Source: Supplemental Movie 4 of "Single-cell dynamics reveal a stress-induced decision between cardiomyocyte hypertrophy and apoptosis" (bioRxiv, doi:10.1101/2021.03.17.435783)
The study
The authors film cultured neonatal rat cardiomyocytes in 96-well plates, treat them with different compounds, and track cell size and cell death markers in the same single cells over time.

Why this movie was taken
It shows one dose, 10 µM isoproterenol (ISO, a β-adrenergic receptor agonist), from a concentration series. Three panels show the same field. Left: Hoechst (blue, DNA) and eGFP (green, lentiviral, from a ubiquitous promoter, so not specific to cardiomyocytes; shows cell shape and reflects protein synthesis). Middle: automated outlines of GFP-positive cells (white), with tracked nuclei in arbitrary colours with identifier numbers. Right: annexin V (yellow, binds apoptotic cells) and propidium iodide (PI, magenta, labels cells with permeable membranes), with white cell outlines. Widefield, 10× objective, one image per hour for 48 h; no clock is printed. Scale bar 100 µm.

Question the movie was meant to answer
Under 10 µM ISO, what happens over 48 h to the area, shape and GFP signal of individual cells, and which cells, if any, acquire annexin V or PI signal, and when?

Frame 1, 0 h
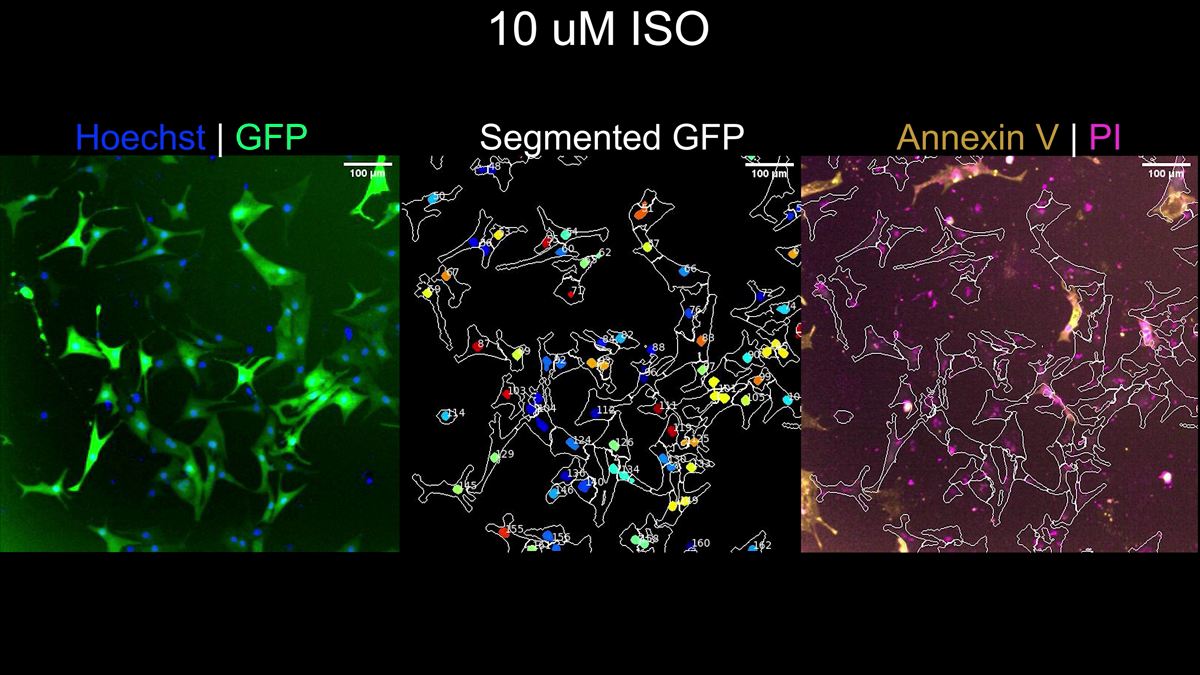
Neonatal rat cardiomyocytes are attached and spread in a sparse network, many drawn into angular or spindle shapes with processes reaching toward neighbours. These immature heart cells still remodel freely in culture, and their size reflects the balance between protein synthesis and breakdown as well as how far they spread. Isoproterenol activates their β-adrenergic receptors, which in other work raises cAMP and PKA activity, increases calcium cycling and contraction, and can drive hypertrophy; sustained strong stimulation can instead promote apoptosis. The experiment asks which course each cell takes at 10 µM.

At this baseline, GFP varies widely between cells, probably from differences in lentiviral dose and expression as well as cell thickness. Many Hoechst-stained nuclei lie in cells with little or no GFP, so the outlines follow only part of the population, possibly including fibroblasts. Some outlines hold two or more nuclei, from either binucleate cells or touching neighbours merged by segmentation.

Some death-marker signal is already present: annexin V marks several cells, including an elongated one beside cell 76, and small PI-positive spots are scattered through the field, many outside the outlines. This probably reflects damage from isolation, plating or transduction, so only later gains can suggest a response to ISO.

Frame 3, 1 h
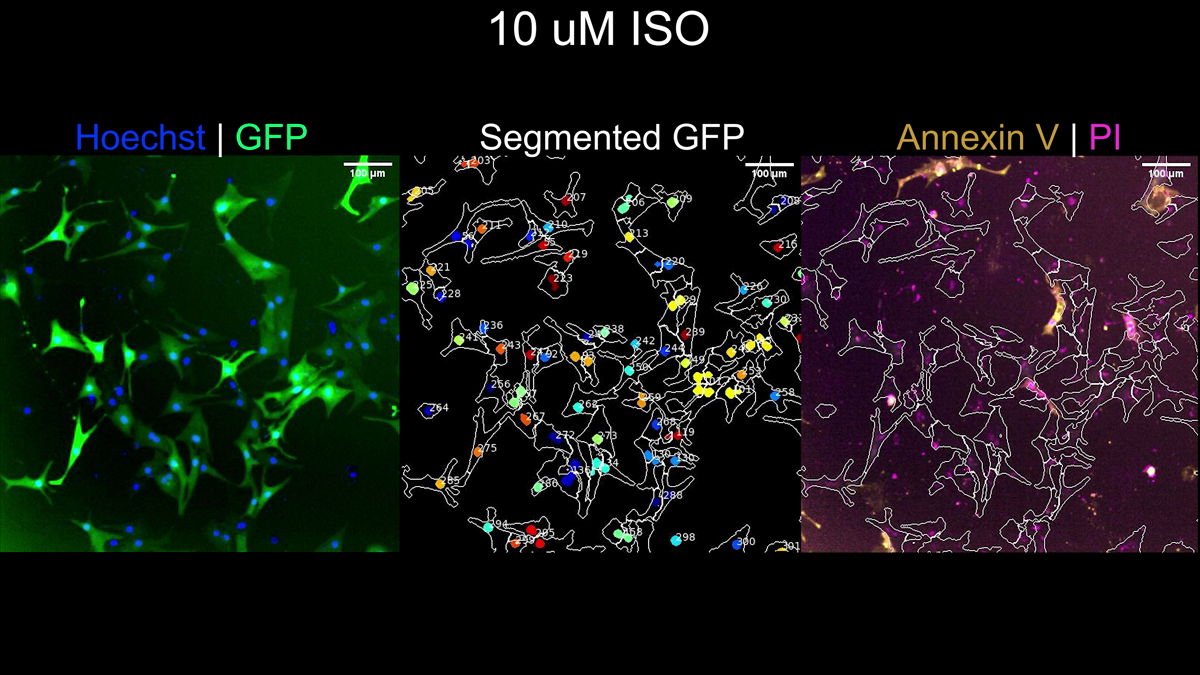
The cardiomyocytes keep nearly the same shapes and processes after one hour in ISO, with no clear change in area or GFP. β-adrenergic signalling through cAMP normally starts within minutes, so it may already be active here, but hypertrophy needs accumulated new protein and usually takes many hours. The whole field has shifted together, so this displacement is not migration.

No outlined cell clearly gains annexin V or PI. The elongated annexin V-positive cell and the scattered PI spots keep their places relative to neighbours, so no early wave of death is visible.

New numbers do not mean new cells: 87 is now 241 and 112 is 262, while 119 and 55 have passed to neighbours, probably because the shift confused tracking. Old outline 92 is now split around its two nuclei, as 247 and 92, which favours touching cells over binucleation there, though segmentation remains uncertain. The thin arc now extending from 56 may be a faint process newly traced rather than new growth.

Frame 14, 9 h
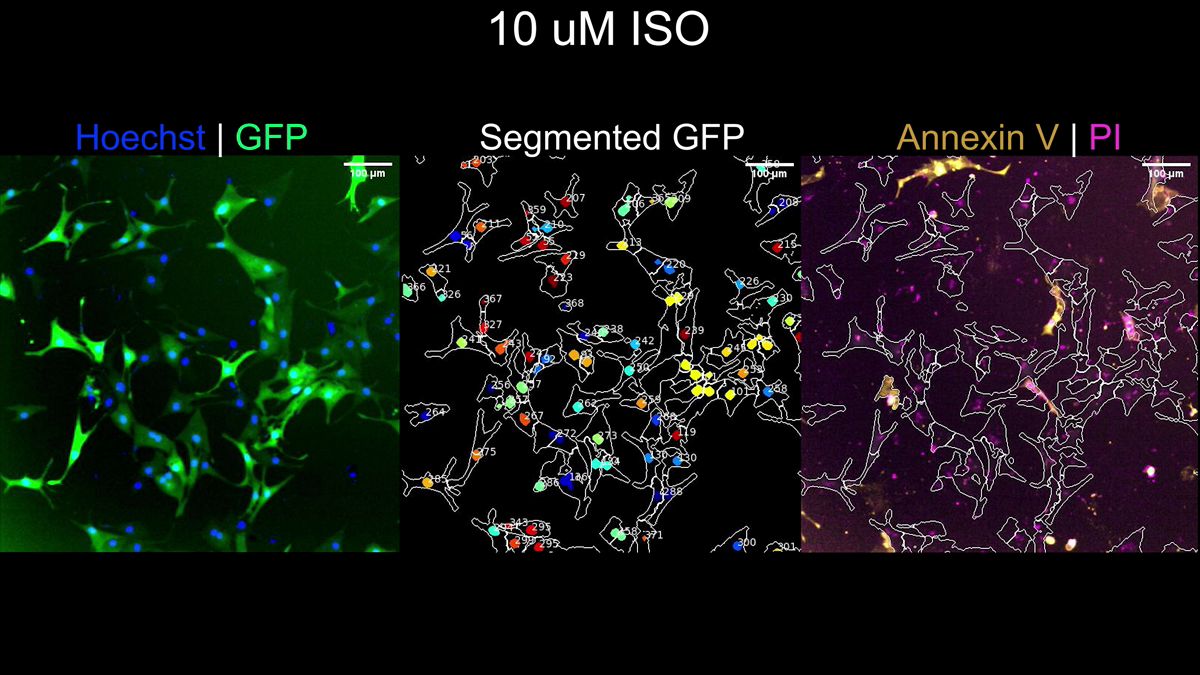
One cell has begun to die in what looks like apoptosis, while several neighbours spread and gain GFP. Cell 256, left of 257, was an intact GFP-positive cell without annexin V at 7 h (the 8 h image only repeats 7 h). By 9 h annexin V covers it and its GFP has broken into speckles. Annexin V binds phosphatidylserine once it is exposed on the outer membrane, and the fragmented cytoplasm suggests blebbing, so both changes came within two hours. A bright PI spot already lay against the cell at 0 h, so PI cannot date its membrane rupture. A single death cannot be assigned to ISO.

Growth is already visible elsewhere. Since 1 h, GFP has risen by roughly 25–30% in 272, 136 and 288, and 264 has opened from a small rounded outline into a spindle more than twice as large, though some of that may be faint cytoplasm becoming detectable. Cell 241 has extended its outer process by about 40 µm and 213 has pushed out a new side process by about 25 µm. These gains fit protein accumulation with spreading, as in early hypertrophy, but recovery from plating or rising lentiviral expression could do the same.

The arc near 56 is still traced only on and off, and 327, replacing 236, is a relabelled cell.

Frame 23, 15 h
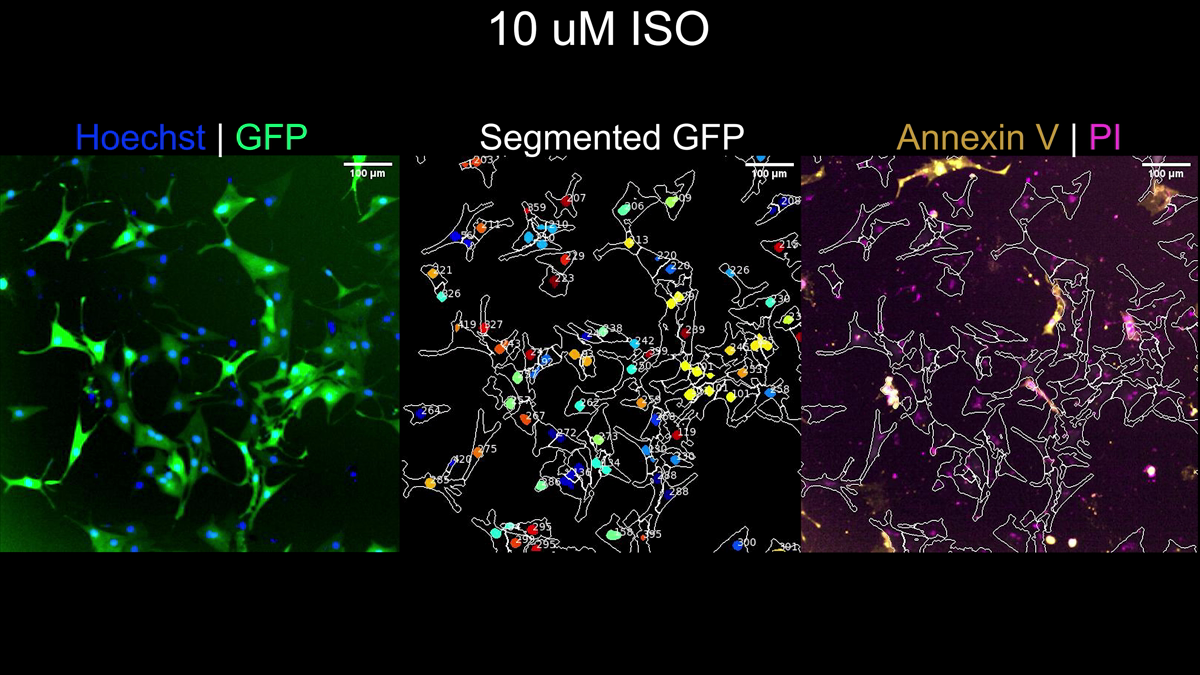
The dying cell beside 257 has moved from early apoptosis to membrane failure. At 9 and 10 h annexin V spread over its body with only a local PI-bright spot; by 11 h it has collapsed into compact clumps where strong annexin V and PI overlap, and number 256 is gone. PI entry one to two hours after phosphatidylserine exposure fits secondary necrosis, common in cultures lacking phagocytes to clear dying cells, and dates the rupture to about 10–11 h. The remnant then changes little to 15 h, with only GFP speckles left, probably because soluble GFP leaked out.

A second cell is also dying. The compact cell at the left edge, numbered 366 at 9–10 h, pulls in its tail and rounds up by 11 h, and PI brightens there; annexin V specks appear around it from 13–14 h and spread by 15 h. The field edge hides part of it, and an older PI spot nearby blurs the order of the two markers.

Survivors keep growing. Between 9 and 15 h GFP rises by another fifth or so in 272 and 136 and by about a quarter in the group at 210, where a once faint cell is now bright. The processes of 241 and 213 lengthen further.

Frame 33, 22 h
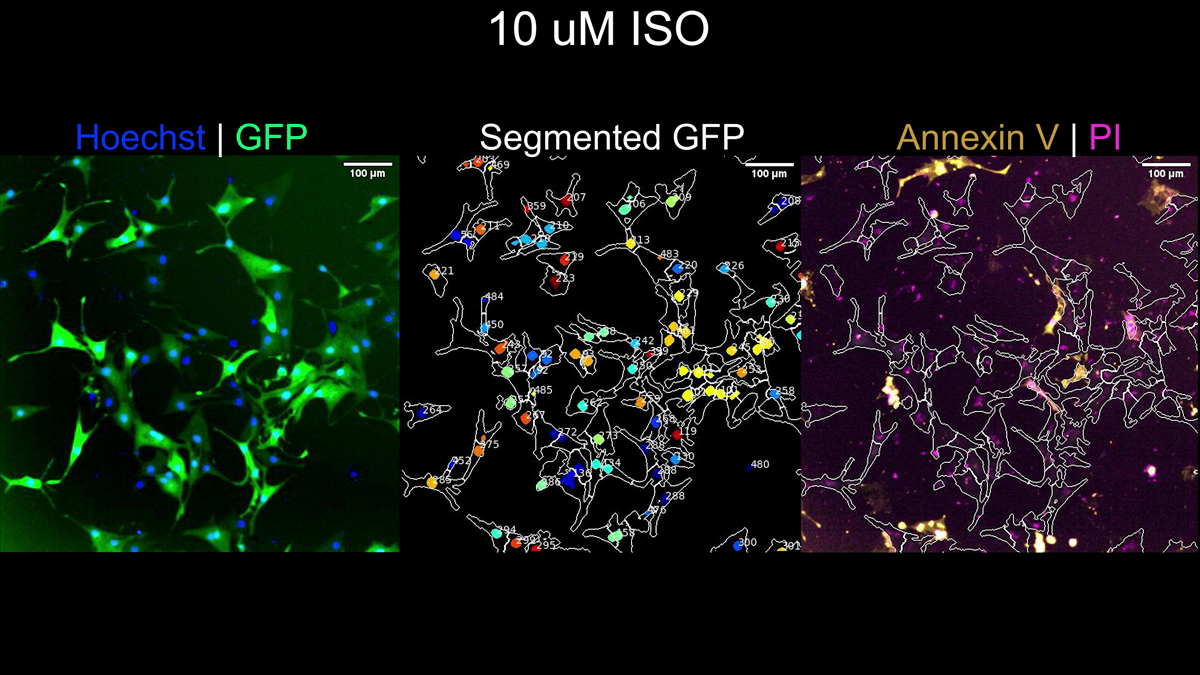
Death is no longer isolated, while many survivors go on growing. The left-edge cell completes its death first: its annexin V is strong by 16 h as its GFP disappears, so its membrane has probably failed. At the bottom edge, the upper cell of 295 breaks up within about an hour at 19 h, with GFP fragments, a distorted nucleus and new annexin V together, and PI joins by 20 h.

In the crowded GFP-positive group just right of 399 and 259, annexin V is absent at 20 h, faint over one cell at 21 h and strong at 22 h. That cell is drawing in its processes but lacks clear PI, so its membrane is probably still intact. Merged outlines prevent assigning it to one tracked nucleus. These staggered losses fit asynchronous apoptosis, possibly promoted by sustained β-adrenergic stimulation, but background culture death could look the same.

Between 15 and 22 h GFP rises by about a third in 272, whose outline also widens modestly. The two-nucleus cell at the bottom edge brightens and widens after having been faint at 9 h, and 241 and the bright cell beside 210 extend further. Growth and death therefore run side by side in different cells.

Number 480 sits at an older PI spot, so it probably marks debris or a dead nucleus, not a new cell.

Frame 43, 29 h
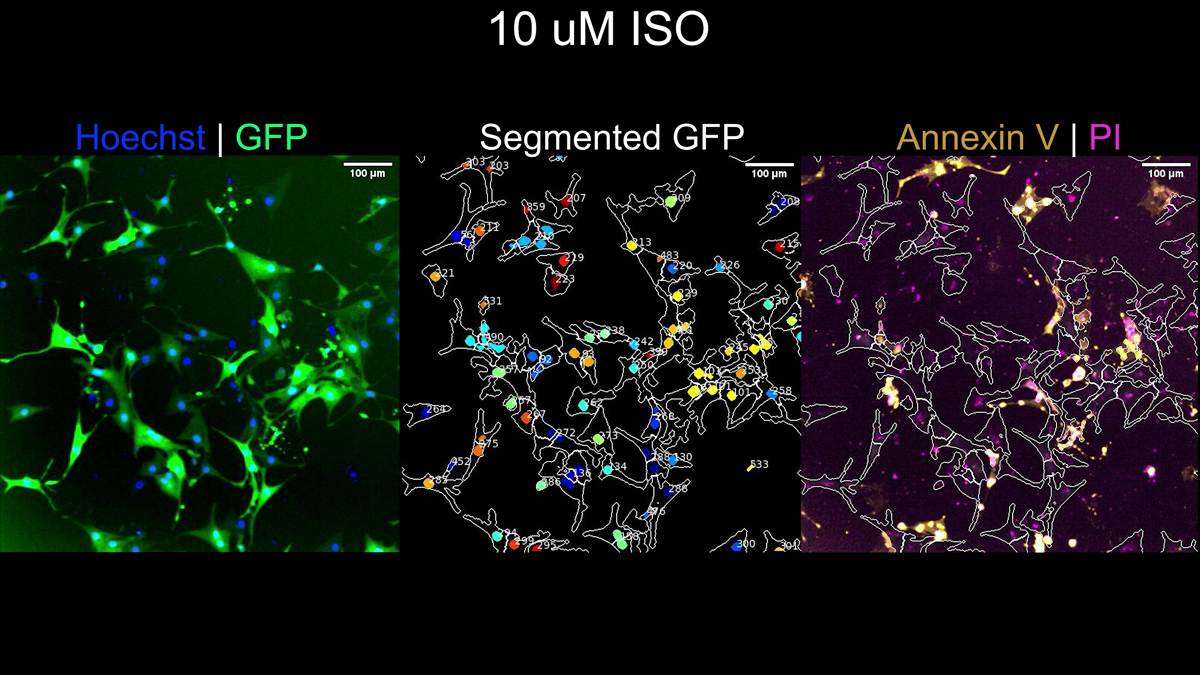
Apoptosis is now accelerating: several cells die within these seven hours, more than in the whole first day. Cell 206 shows the sequence best. It is intact at 22 h, its GFP breaks into bleb-like speckles at 23 h and draws into beads by 24 h; annexin V is clear on the beads by 25 h and PI joins at 26 h. Fragmentation therefore precedes detectable phosphatidylserine exposure here by one to two hours; in other cells, caspase-cleaved ROCK1 is needed for such blebbing (PMC8087448). Its main nucleus narrows, suggesting condensation; the second tracked piece was a PI-positive object already beside it.

A cell beside 134 fragments and gains annexin V together at 23 h, then becomes PI-positive clumps by 25 h, so the order is not separable in every cell. The cell right of 259 rounds and takes up PI by 24–26 h. Cells at 119 and 245 fragment at 26–28 h with annexin V, and 243 collapses between 28 and 29 h, with faint annexin V at 28 h.

Meanwhile survivors grow: 272 is now more than twice as GFP-bright as at 1 h with a clearly wider outline, 288, the bottom-edge cell and the spindle cell at 85 brighten, and 241's process reaches the field edge. ISO's contribution to either course needs an untreated control.

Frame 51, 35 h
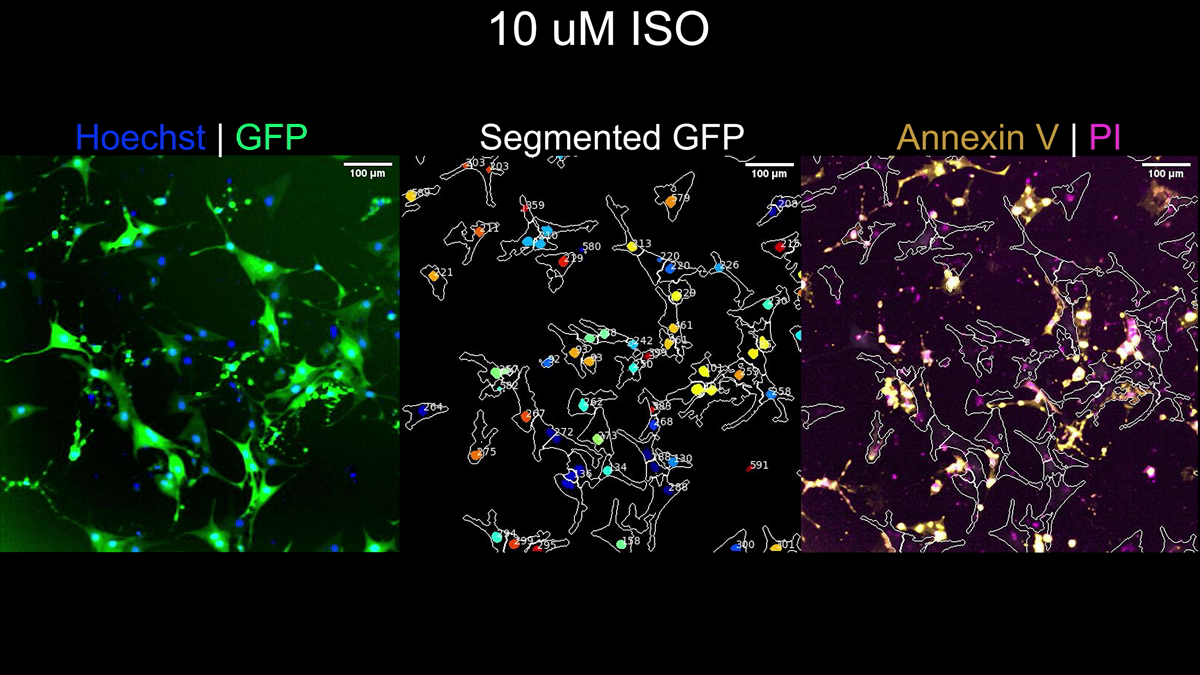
Apoptosis continues to spread, now reaching cells away from the crowded clusters, so local density cannot explain all of it. The process-bearing cell 285, with 452 on one of its processes, shows the order well: it is smooth at 31 h, its GFP beads at 32 h, and annexin V with PI lines the body and processes at 33 h. It fragments largely in place, probably because adhesions hold while the cytoskeleton is dismantled.

Cell 56 similarly beads at 31–32 h, with annexin V and PI clear around its remains by 34 h. Cell 275 beads at 34 h and shows only a little annexin V at 35 h, again placing fragmentation first. Cell 223 instead fragments and gains annexin V within the same hour, at 31 h, and loses its number by 32 h. Cell 207 is compact and annexin V-positive by 33 h. The left cell at 92 breaks up at 33–34 h as annexin V appears, and 250's branched body is beaded by 35 h without strong annexin V.

Near 490, the outline vanishes at 35 h while a bright, spread GFP-positive cell remains, so outline loss alone does not prove death. Survivors such as 272, 264, 213 and 288 hold the GFP and, in 272 and 264, the area they have gained, while the spindle cell at 85 still brightens. Whether ISO drives the losses remains unresolved.

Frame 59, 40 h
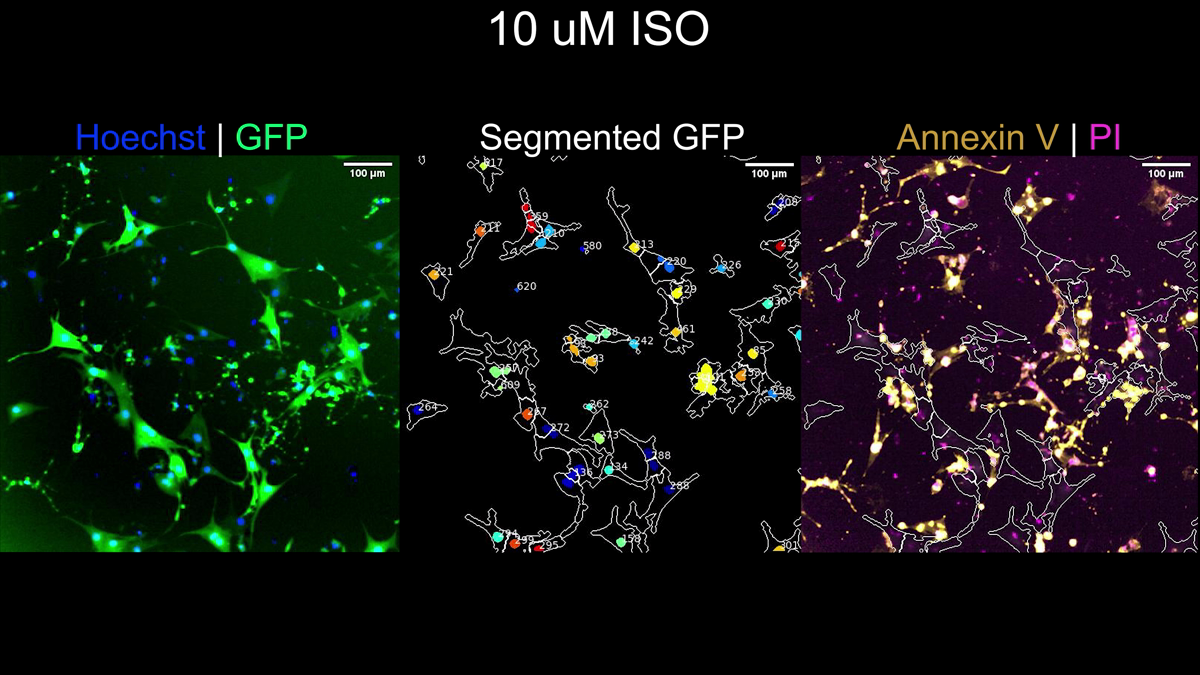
Apoptosis keeps removing cells one by one, and 275 completes the sequence it began earlier. It was beaded with little annexin V at 35 h; by 36 h its remains are annexin V-bright and its number is gone, and PI joins by 37 h, again placing fragmentation before clear phosphatidylserine exposure.

Cell 250 follows the same order: its beaded remains gain annexin V and PI from about 37 h, and numbers 250 and 399 vanish only at 40 h, so loss of a number lags death by hours. Cell 219 breaks up at 37–38 h, annexin V is clear on its fragments at 39 h, and its outline is lost at 40 h. Cell 262 fragments at 38 h with a shrunken nucleus and no strong annexin V yet, and the left cell of 93 starts to break up at 39–40 h. In the crowded group at 101, GFP has also fragmented by 40 h. Cell 359's extra tracked pieces at 39–40 h are the number spreading onto the nucleus of the bright cell beside it, which stays intact.

The bright, spread cell beside 257, probably the one near 490, regains an outline by about 39 h, supporting its survival. Growth is levelling off: 272, 213 and 288 hold their earlier GFP gain, partly because the display nears saturation, while 85 and 264 still brighten slightly. Death is now the faster change; its dependence on ISO is still unproven.

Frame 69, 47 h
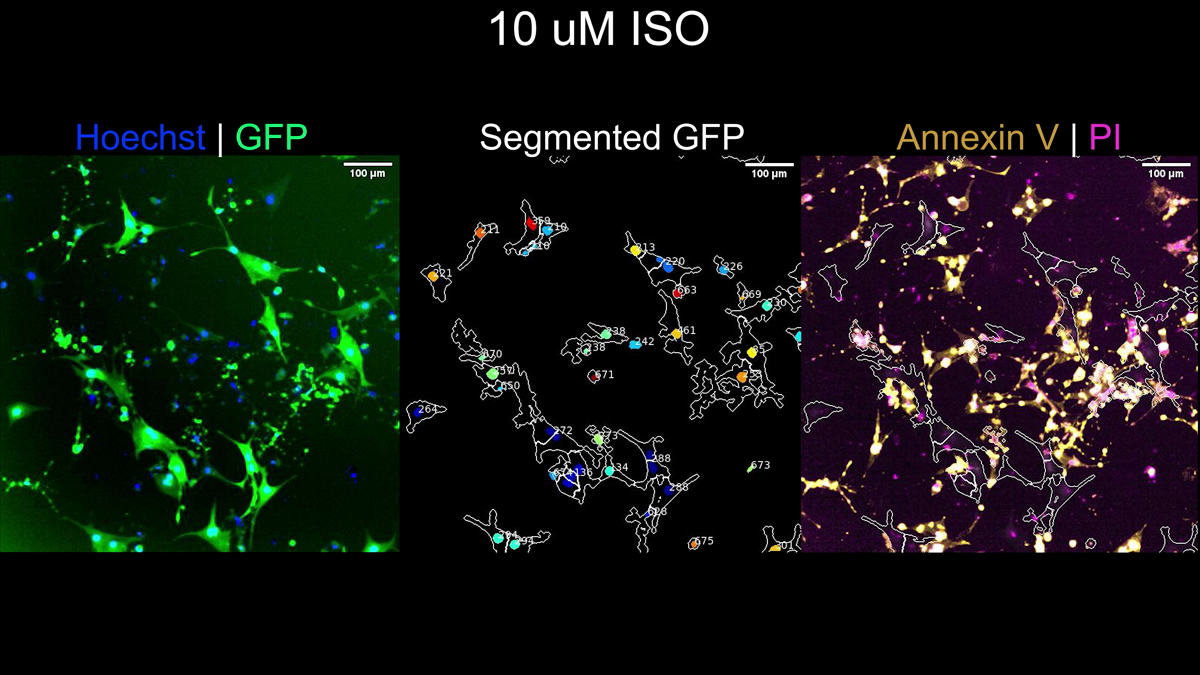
Apoptosis now reaches the bright, spread cell beside 257, which seemed to be a survivor. Its long process begins to bead at 42 h and its body breaks into blebs at 43 h; annexin V and PI become clear over it only at 45 h and strengthen through 47 h. Fragmentation thus precedes clear phosphatidylserine exposure and membrane failure by about two hours. Cell 273 holds a triangular shape through 43 h, fragments at 44 h, and annexin V gathers around its pieces from 45–46 h, in the same order.

Other deaths fill in between. Cell 267 blebs at 43 h and becomes a compact PI-positive remnant, 229 has rounded up by 44 h and gains annexin V by 46–47 h, and the left cell of 93 is an annexin V-bright clump by 44 h. In the 210 group one faint cell condenses and gains annexin V by 44 h, while the bright cell now numbered 359 keeps its spread body.

The outline of 213's process toward the former 206 comes and goes, which is faint tracing rather than retraction. Cells 213, 264, 272, 288, 85 and the bottom-edge cell persist. They show little further gain in this interval but keep the higher GFP, and in 264 and 272 the larger area, that they built up earlier, so this field holds both hypertrophy-like growth and asynchronous death.

